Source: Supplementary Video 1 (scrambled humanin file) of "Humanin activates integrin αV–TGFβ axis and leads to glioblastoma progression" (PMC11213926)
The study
The authors treat human glioblastoma stem cells, which normally grow in suspension, with humanin, a small peptide encoded in mitochondrial DNA, and test its effects on cell behaviour, integrin and TGFβ signalling, and tumours in mice.

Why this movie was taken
It is the control of a live-imaging set; the other files show humanin alone or combined with TGFβ, the integrin blocker GLPG0187 or a further treatment. X02 cells were stuck to a glass-bottom dish with the adhesive Cell-Tak and the next day given 20 µM scrambled humanin, the control peptide. They were filmed for 24 h on a Nanolive 3D Cell Explorer-fluo. One grey panel; no dye or fluorescent marker is mentioned, so the contrast is probably label-free (refractive index). The file has 2499 frames. No clock or scale bar.

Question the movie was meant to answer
How far and how fast do the cells move over a day with the control peptide?

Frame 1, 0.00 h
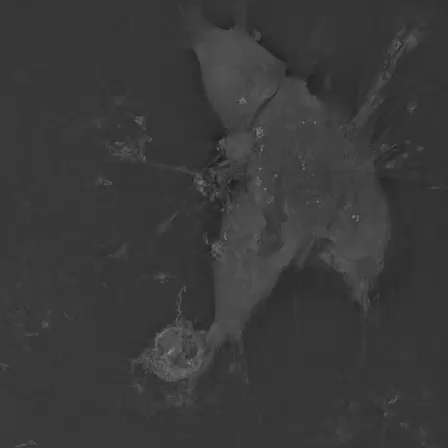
These patient-derived glioblastoma stem cells normally grow as floating spheres, but here Cell-Tak, an adhesive, holds them to glass so their crawling can be followed. To move, such a cell pushes out actin-rich protrusions, grips matrix through integrins, pulls with actomyosin and releases its rear; neighbours that hold on to each other limit how far each can go. Humanin is being tested as a modifier of this integrin and TGFβ machinery, and the scrambled peptide shows how much the cells move without its specific sequence.

At the start the cells are already attached and spread, not rounded. Several flattened, tapering bodies overlap in one cluster, with a narrow cleft marking where the uppermost cell abuts its neighbour. Long processes reach out from the cluster, and fine threads trail from the tapered ends, either exploratory protrusions or retraction fibres; a still frame cannot tell which. Small, highly refractile granules inside the bodies are probably lipid droplets or other dense vesicles. Beside the lower cell's tip, a rounded, rough-rimmed body may be a poorly attached or dying cell, while the scattered material around the cluster is probably cell remnants or shed membrane. Speed and direction cannot yet be judged.

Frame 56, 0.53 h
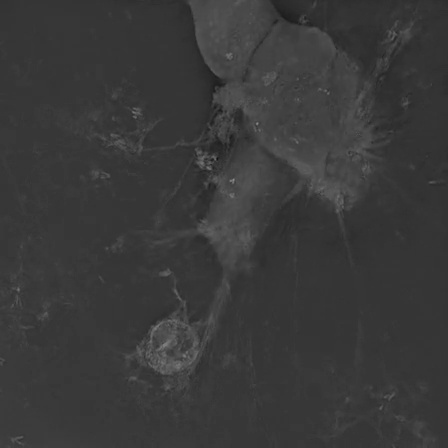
The cluster is crawling as a group, hauling in its rear: the upper two cells stay pressed together along their cleft while both advance steadily past the nearly stationary scattered material, so this is not mainly stage drift. The trailing ends move farther than the bodies, shortening the cells. The lower cell's blunt end narrows into a thin tail still reaching the rounded body, and the tapered cell on the other side pulls in, leaving a straight thread. That pattern suggests actomyosin contraction with adhesions released piecemeal, and identifies at least these rear threads as retraction fibres, which the first frame could not settle. The fan of fibres along the flank probably marks attachments left as that edge withdrew.

The lower cell lags, its boundary with the larger neighbour becoming clearer, and by the end it has thin side processes, possibly new protrusions. The upper cell's front has left the field, so its leading edge cannot be judged. Clearly, Cell-Tak and scrambled peptide still permit active migration.

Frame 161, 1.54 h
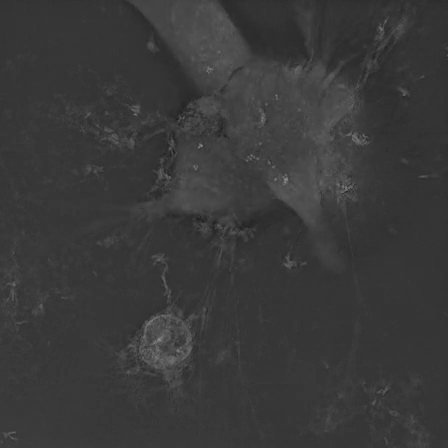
The cells are repolarizing, each along its own axis, so the shared advance in my last note did not last. The lower cell lets go of the rounded body: its tail shrinks to thin threads and a ragged deposit, while the side process I called a possible protrusion broadens into a tapering arm. Losing the old attachment probably lets contraction pull the body toward the new adhesions.

The large cell finishes retracting, and from about 0.6 to 1.0 h small round bulges swell and vanish on its withdrawing flank, probably blebs raised by that contraction. From about 1.2 h it reverses, extending a broad, smooth process from its former rear. Its opposite edge withdraws, leaving spiky fibres, and its granules shift toward the new process, so cell contents are following it. Rac-driven actin assembly at the new front is the likely cause, though nothing here reports it.

The upper cell stretches into a band, still joined to this neighbour across a shortening cleft, so they seem to be pulling apart against a junction that still holds. Clumps stay where edges withdrew, probably shed membrane.

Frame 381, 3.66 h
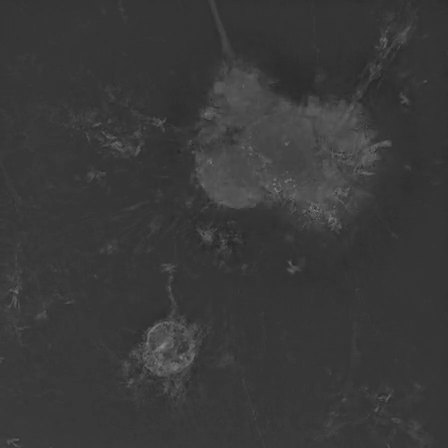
The cells give up their separate fronts and contract into one compact mass, so cohesion wins and the pulling apart I inferred in my last note did not happen. The large cell's new process thins to a point by 1.9 h and its broad base draws back by about 2.1 h, leaving a thin rod that lasts until about 2.5 h, so its reversal was a failed attempt at repolarizing. Over the same period the upper cell's far end pulls back into view, then rounds up against its neighbour as their cleft fades. The lower cell holds out longest: its side arm retracts after 2.6 h, leaving a fan of fibres and a smooth, rounded margin.

Contraction probably now exceeds the grip on Cell-Tak, while cell-cell contacts hold, perhaps echoing this line's sphere habit. Small, rounded bulges return along the edges from about 1.8 h and resemble the earlier ones on the retracting flank. In other cells blebs are driven by pressure from the contractile actomyosin cortex (PMC3989058), so they fit high cortical tension, although imaging stress or early injury could also cause them. By the end the upper cell has a thickening thin process, possibly a new protrusion. Much shape change has yielded little net travel.

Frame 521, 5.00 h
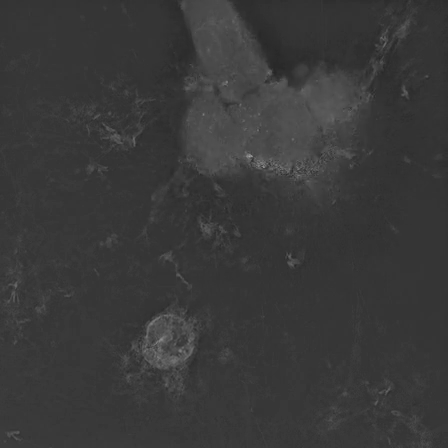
The compact mass breaks symmetry: the thin process I flagged becomes the upper cell's leading arm. It stays narrow until about 4.3 h while the cell behind it smooths into an oval, then the body pours into it within some 15 minutes, making a broad band that runs out of view. That slow-then-fast sequence suggests the tip gained firm adhesion before contraction drove the body forward, though the tip lies outside the field.

The others follow partway. Their rear edge draws in beyond the slight shift of the deposits, and its granules and ruffled membrane condense into a tight band, consistent with a contracting rear. A dark cleft reopens behind the upper cell by 5.0 h, so their contact is being strained or loosened, but they have not separated.

Blebs along the far lobe come and go until it ends largely smooth and rounded, favouring cortical tension over progressive injury. The adhesive and control peptide therefore still permit rapid bursts between stalls.

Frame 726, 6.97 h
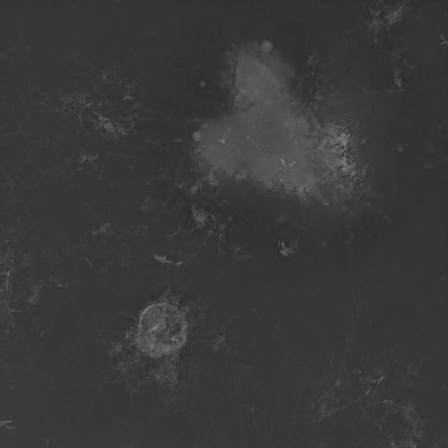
The upper cell gives up its advance and is drawn back onto its neighbours, so the burst I described was another failed attempt to leave. Its arm tapers by 5.7 h, its rounded tip enters view by 6.3 h, and it then shortens quickly. The tip moves opposite to the small drift of the deposits, so the retreat is real. The firm tip adhesion I inferred either failed or never formed. The cleft behind it largely fades, which fits contacts that held under strain.

The far lobe collapses into rough membrane and loses its link to the fibrous strand beyond. The rough band shifts from the lower edge to that flank, while the lower edge moves outward. That weakens my contracting-rear reading: the band could be ruffling or folded, retracting membrane.

Rounded bulges return on the near lobe and retreating tip, and a small sphere lies free beside them. High cortical tension during contraction probably explains the blebs, but shedding from stressed cells remains possible. Net travel stays small.

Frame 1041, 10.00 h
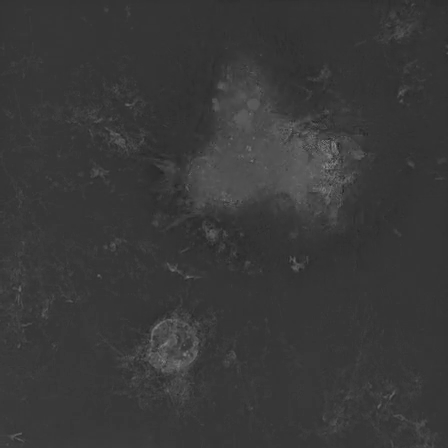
The upper cell makes two more failed bids to leave. By about 8.4 h it has swollen into a smooth, pointed lobe joined to the mass by a narrow neck, its tip pushed out well beyond the drift of the deposits. The lobe pulls back within about ten minutes and its neck broadens. From about 8.6 h its tip sends out a thin thread in a new direction; tapered swellings form along it near 8.75 h and again at 9.0 h, when one joins the tip through a short neck, and all of it is gone by about 9.1 h. The swellings are probably cytoplasm or membrane pushed into a process that found no lasting grip. By 9.5 to 10 h the cell is fainter and studded with round bulges. Contraction against held contacts probably drives this blebbing, but its return weakens my view that injury was unlikely.

The near lobe now takes the lead. It draws in slightly until 9 h, advances relative to the deposits by 9.5 h, and by 10 h bears fans of fine fibres. Because its edge is not visibly withdrawing, they are probably exploratory protrusions gripping the dish, although retraction fibres remain possible. On the opposite side, a slender process visible near 7.5 h largely disappears within half an hour, while the rough flank persists. The cells keep probing in different directions, so net travel stays small.

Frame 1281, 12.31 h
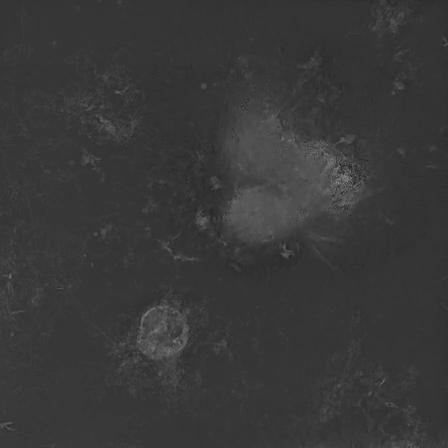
The near lobe tries to leave in two directions, then gives up both. Its fibre fans precede a long arm on the same side by 10.8 h, supporting my reading of them as exploratory protrusions, while a thinner process appears on the opposite side. By 11.2 h the lobe is a bipolar spindle, outlined by a cleft against the upper cell. The first arm is gone by 11.5 h as the opposite one lengthens, so front and rear have swapped; that arm is a stub by 11.9 h and thin fibres by 12.3 h. Competing fronts probably pulled until contraction broke the weaker grip on each side in turn.

This time the body moves: relative to the deposits, it shifts by one to one and a half times the rounded body's diameter, and the upper cell withdraws its tip. The cleft deepens but the cells stay joined. The large cell that entered the mass no longer has an outline of its own, so it probably lies beneath or is merged in view with the upper cell. The upper cell's blebs largely vanish by 10.4 h, favouring reversible cortical tension over injury, although one small free sphere, possibly shed, stays behind.

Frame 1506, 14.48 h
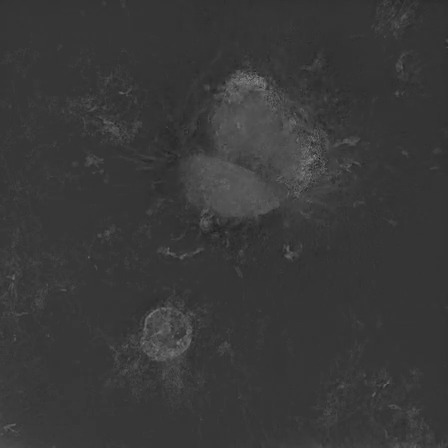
The near lobe now leads one complete crawling step, but the step retraces ground the cluster had just given up. The lobe stretches into a spindle by 13.0 h, then its front surges until about 13.8 h, passing a small deposit that had lain just ahead. It then nearly stalls while the rough flank at the cluster's rear keeps drawing in, leaving fibres behind. Front extension followed by rear retraction is the usual crawling cycle. Fine fibres fan ahead of the stalled front, probably probing for new grip, as nothing there has withdrawn.

The lobe travels about one rounded-body diameter relative to the deposits and the group's centre about three-quarters of one, both returning almost exactly to where they lay near 11.2 h. The rough flank trails this advance, which revives my contracting-rear reading there. The upper cell's tip advances slightly and gains a similar dense, rough cap, perhaps ruffling, so this texture alone does not mark a rear.

The cleft sharpens along the lobe, now a distinct tapered cell, but the neighbours still move together, suggesting persistent contact. The cluster is shuttling back and forth here, so net travel is not accumulating.

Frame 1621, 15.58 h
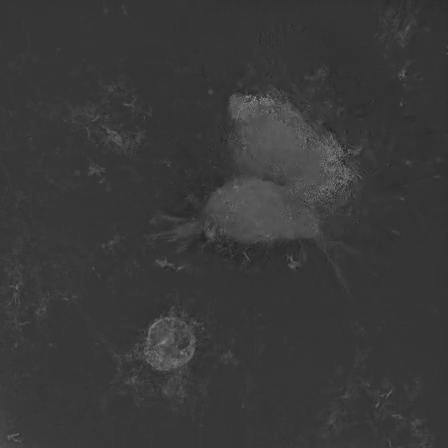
The near lobe undoes much of its step, and the cluster follows partway. The lobe's stalled front lets go first: its probing fibres fade and the spindle shortens into an oval by about 14.8 to 15.0 h, so they probably never gained firm grip. Fibres then gather at its former rear into a tapering process by 15.2 h. The body follows, moving back by over half a rounded-body diameter relative to the deposits, while the group's centre returns by only about a third of one.

The rough flank now moves outward, reaching deposits that lay beyond it. That again undercuts my contracting-rear reading; ruffling or loosely attached, folded membrane fits both directions better.

By 15.4 h the lobe also sends a broad process from its newly trailing end, which becomes a fan of fibres by 15.6 h while the opposite one thins. Competing fronts have probably returned. The notch between lobe and neighbours widens at one end, but they remain joined and travel in the same direction. Transient bulges on the upper cell smooth again, consistent with reversible blebbing.

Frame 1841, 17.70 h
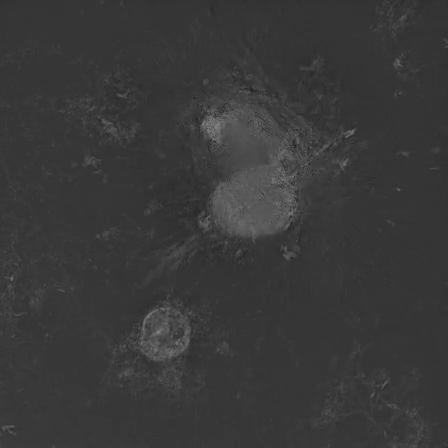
The cluster contracts into a smaller, rounder mass, and neither of the near lobe's competing fronts wins. The front near the rough flank begins thinning to threads by 16.3 h, and the last thread is gone by about 17.2 h. The opposite fan swings toward the rounded body and outlasts it, but by 17.7 h the lobe has pulled away from the clump at its base, so the remaining fibres are probably retraction fibres. The lobe shortens at both ends while its centre hardly moves relative to the deposits, as expected if contraction overcomes grip on both sides.

The rough flank gives way last and fastest, withdrawing mostly after 17 h and leaving a straight thread strung to a deposit, plus wisps along the outer edge. The lobe's own shrinking edge roughens too, which favours folded, retracting membrane over active ruffling there. The upper cell draws toward the lobe, its tip becoming a dense knob and its body fainter, perhaps thinner or partly out of the imaged plane. Contacts still appear to hold, and this shape change adds little net travel for the lobe.

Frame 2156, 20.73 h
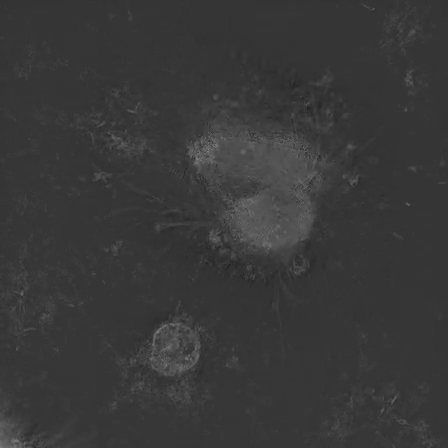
The cluster re-spreads after its contraction, this time sideways, so the compact state was again reversible. The upper part grips the dish anew between about 18.2 and 19.2 h. Its dense knob and the opposite rough flank move apart, widening it by about half, and the flank overruns the thread it had left. Its body also regains contrast, so the earlier faintness was not lasting loss of material. After 19.2 h its outer edge draws in, leaving fibres, while the width largely holds, as if contraction were reshaping the cell into a band between two anchored ends.

A cleft opens on the knob side, but the cells stay joined at the other end. The near lobe briefly points a fan of fibres outward at 19.2 h, then rounds up. By 20.7 h it has a longer thin process there and fine threads beyond its lower edge, which has not clearly withdrawn; these are probably new probes. Its centre barely moves relative to the deposits. What is probably another cell edges into the field beyond the rounded body, so motility is not confined to this cluster.

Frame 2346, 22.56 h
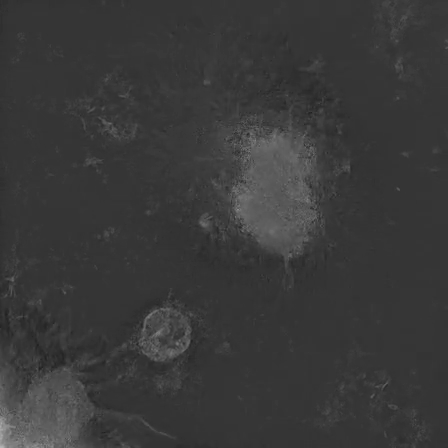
The cluster loses the wide stance of my last note: one of the two anchors I inferred gives way. The upper cell's dense knob stays out until about 21.3 h, then thins into loose, wrinkled membrane by 21.9 h as the body draws away. By 22.6 h that end has withdrawn nearly one rounded-body diameter relative to the deposits and the cleft has closed, leaving one compact oval. Actomyosin contraction probably overcame adhesion here. The wrinkling fits folded, retracting membrane.

The near lobe's sideways probe fades by 21.3 h, so it probably found no lasting grip. Its lower edge instead advances about a third of that diameter to the ring-like deposit, with a thin process beyond, supporting my reading of the lower threads as probes.

The newcomer is now clearly a separate cell. Its long processes precede its body, whose front enters quickly after 21.9 h, advancing just over one rounded-body diameter in about half an hour, far beyond drift, with one process reaching the rounded body. It covers more ground than the cluster in that time. A hazy, dense mass at the field's edge beside it may be another cell, so I cannot say that freedom from neighbours explains its speed.

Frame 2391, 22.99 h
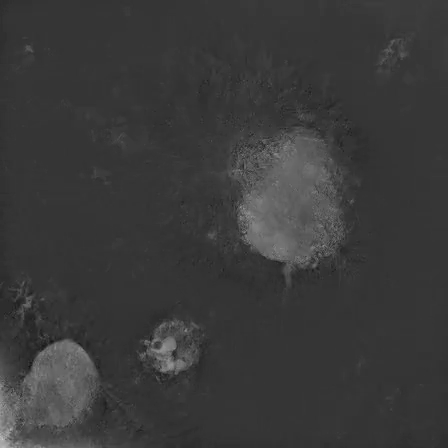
The newcomer stops sending its processes outward and pulls them in, so its quick entry turns into another search for grip. Its long process away from the cluster shortens and is replaced by fine threads. A fan toward the open dish appears near 22.6 to 22.7 h and is soon gone, and the process reaching for the rounded body thins until lost by about 22.85 h. Probably none of these adhesions held against contraction. The body edges forward against the small drift of the deposits, so withdrawing processes need not mean retreat.

The cluster stays one mass. The near lobe's thin lower process becomes a small fan from 22.8 h but its body gains no ground there; the lobe bulges sideways instead.

The final smooth dome on the newcomer, wider lobe and missing fibres coincide with fading deposits, suggesting a higher focal plane, so I would not call them rounding or detachment. That plane reveals dense globules and a vacuole-like space inside the rounded body, strengthening my view of a dying cell.

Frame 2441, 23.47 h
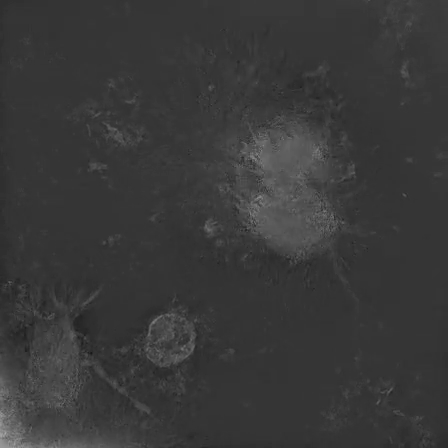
The newcomer is still probing on two sides, so the withdrawal in my last note was at most temporary. As the deposits return to focus, its dome gives way to a tapered body with long processes, confirming that the rounding came from the focal plane; because those processes appear within 5 minutes, some were probably hidden rather than absent. One persists as a single firm rod, longest near 23.3 h, then shortens slightly. On the opposite side, a blade narrows to a spike, spreads into a fan by 23.3 to 23.4 h and splits into spikes again. The body narrows between them without clear travel, probably because actin-driven exploration on both sides balances the pull.

The near lobe swaps probes: its lower process fades by about 23.2 h, while a new one beside it thickens, then thins to a faint thread by 23.5 h, probably finding no lasting grip. A waist returns between lobe and upper cell, so they remain distinct but joined. Relative to the deposits, the cluster hardly moves.

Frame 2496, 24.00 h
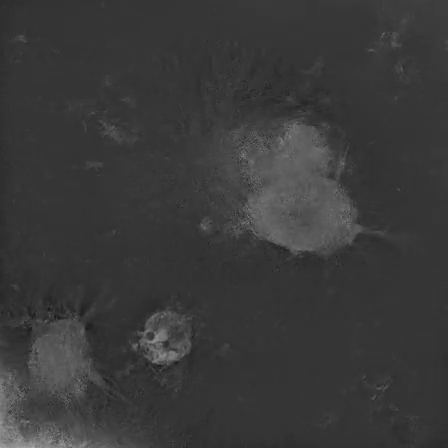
The near lobe commits, for now, to one side. A new sideways process replaces its lower probe by 23.56 h, persists while short spikes beside it come and go, and has a thicker base by 23.9 h. The lobe's body shifts the same way, about a quarter of a rounded-body diameter relative to the deposits, so this probe has probably gained enough grip to bear load. The waist with the upper cell persists, so they remain joined.

The newcomer shortens its rod steadily after about 23.6 h as its body edges toward the rounded body. Contraction may be pulling it forward, but the rod could simply be slipping. At 24.0 h the deposits fade and the rounded body's vacuole reappears, suggesting another focal shift, so the lobe's smoother outline and missing spikes are not evidence of detachment.

Over the day, scrambled peptide and Cell-Tak leave these cells continually motile, but bursts, reversals and cohesion limit the cluster's net travel. One small field cannot give a population speed or show humanin's effect.

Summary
These glioblastoma cells move by extending protrusions, gripping the coated glass and contracting. Actin, integrins and actomyosin are the expected machinery, but nothing here labels them. The cells begin flat and overlapping, haul in their rears by about 0.5 h, and repolarize separately by 1.5 h. By 3.7 h they have contracted into one mass. Much of the following day repeats this cycle. The upper cell pours into a leading arm (4.3 to 5.0 h), is drawn back by 7 h, and fails again near 8.4 and 9.0 h. The near lobe tries opposite arms (10.8 to 12.3 h), and the cluster shuttles: its step to 14.5 h only returns it to its place near 11.2 h, and is partly reversed by 15.6 h. It contracts by 17.7 h, re-spreads by 20.7 h and compacts again by 22.6 h. Fronts probably fail when contraction exceeds their grip, while cell contacts hold. Transient blebs, present from about 0.6 h, fit cortical tension. A newcomer's body enters after about 21.9 h, and the near lobe ends the day following a sideways process. At least three bodies enter the mass but only two are outlined from about 11 h, so the later "upper cell" may include the large one.

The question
The movie answers this partly. Using the rounded body as a reference, the cluster's centre ends about half of that body's diameter from its start, although this is blurred by shape change and an upper cell leaving the field. From 5.00 to 24.00 h the near lobe shifts nearly three diameters, so my phrase "small net travel" understated its slow drift. The newcomer's front advances about two diameters between 20.73 and 24.00 h, if it is the cell first seen at the edge. There is no scale bar, but this microscope model images a field about 90 µm wide (PMC12919655). If the file shows that whole field and spans 24 h, the rounded body is about 9 µm across. The lobe then drifts about 25 µm, little more than 1 µm per hour net, while the upper cell's opening burst covers 7 to 8 µm in half an hour, about 14 µm per hour. Movement is therefore fast in bursts and slow in sum. In the paper's humanin file most cells leave a field of the same size during the day, but one field each gives neither a population value nor a test of humanin.

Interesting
1. The cells cover less dish after 0 h: the cluster's visible area falls by over a third by 3.7 h and stays at about half its starting value from 7 h on, even at 14.48 and 20.73 h, when the deposits are visible. Weakening grip, a return to the sphere habit or imaging stress could explain this, though cells also overlap and leave the field. Moderate confidence. Test: measure area with a membrane dye, varying Cell-Tak density and illumination.

2. Cohesion may restrain travel: the newcomer moves faster than the cluster. Low confidence, because a hazy mass beside it, visible by 22.4 h and still there at 24.00 h, may be another cell. Test: compare sparse and clustered cells, with and without blocking cadherins, after confirming which are present.

3. Withdrawing edges leave fibres and clumps, and cells later advance over some of them. Migrasomes form on retraction fibres, stick to the dish and can carry signals (PMC9786993), but they are about 2 µm vesicles and the ragged clumps look larger, so much of this may be other shed membrane. Similar clumps lie in the humanin file from its first frame. I am confident material is left, but not of its identity or role. Test: label membrane and tetraspanin-4, then track whether protrusions persist longer on the remnants.

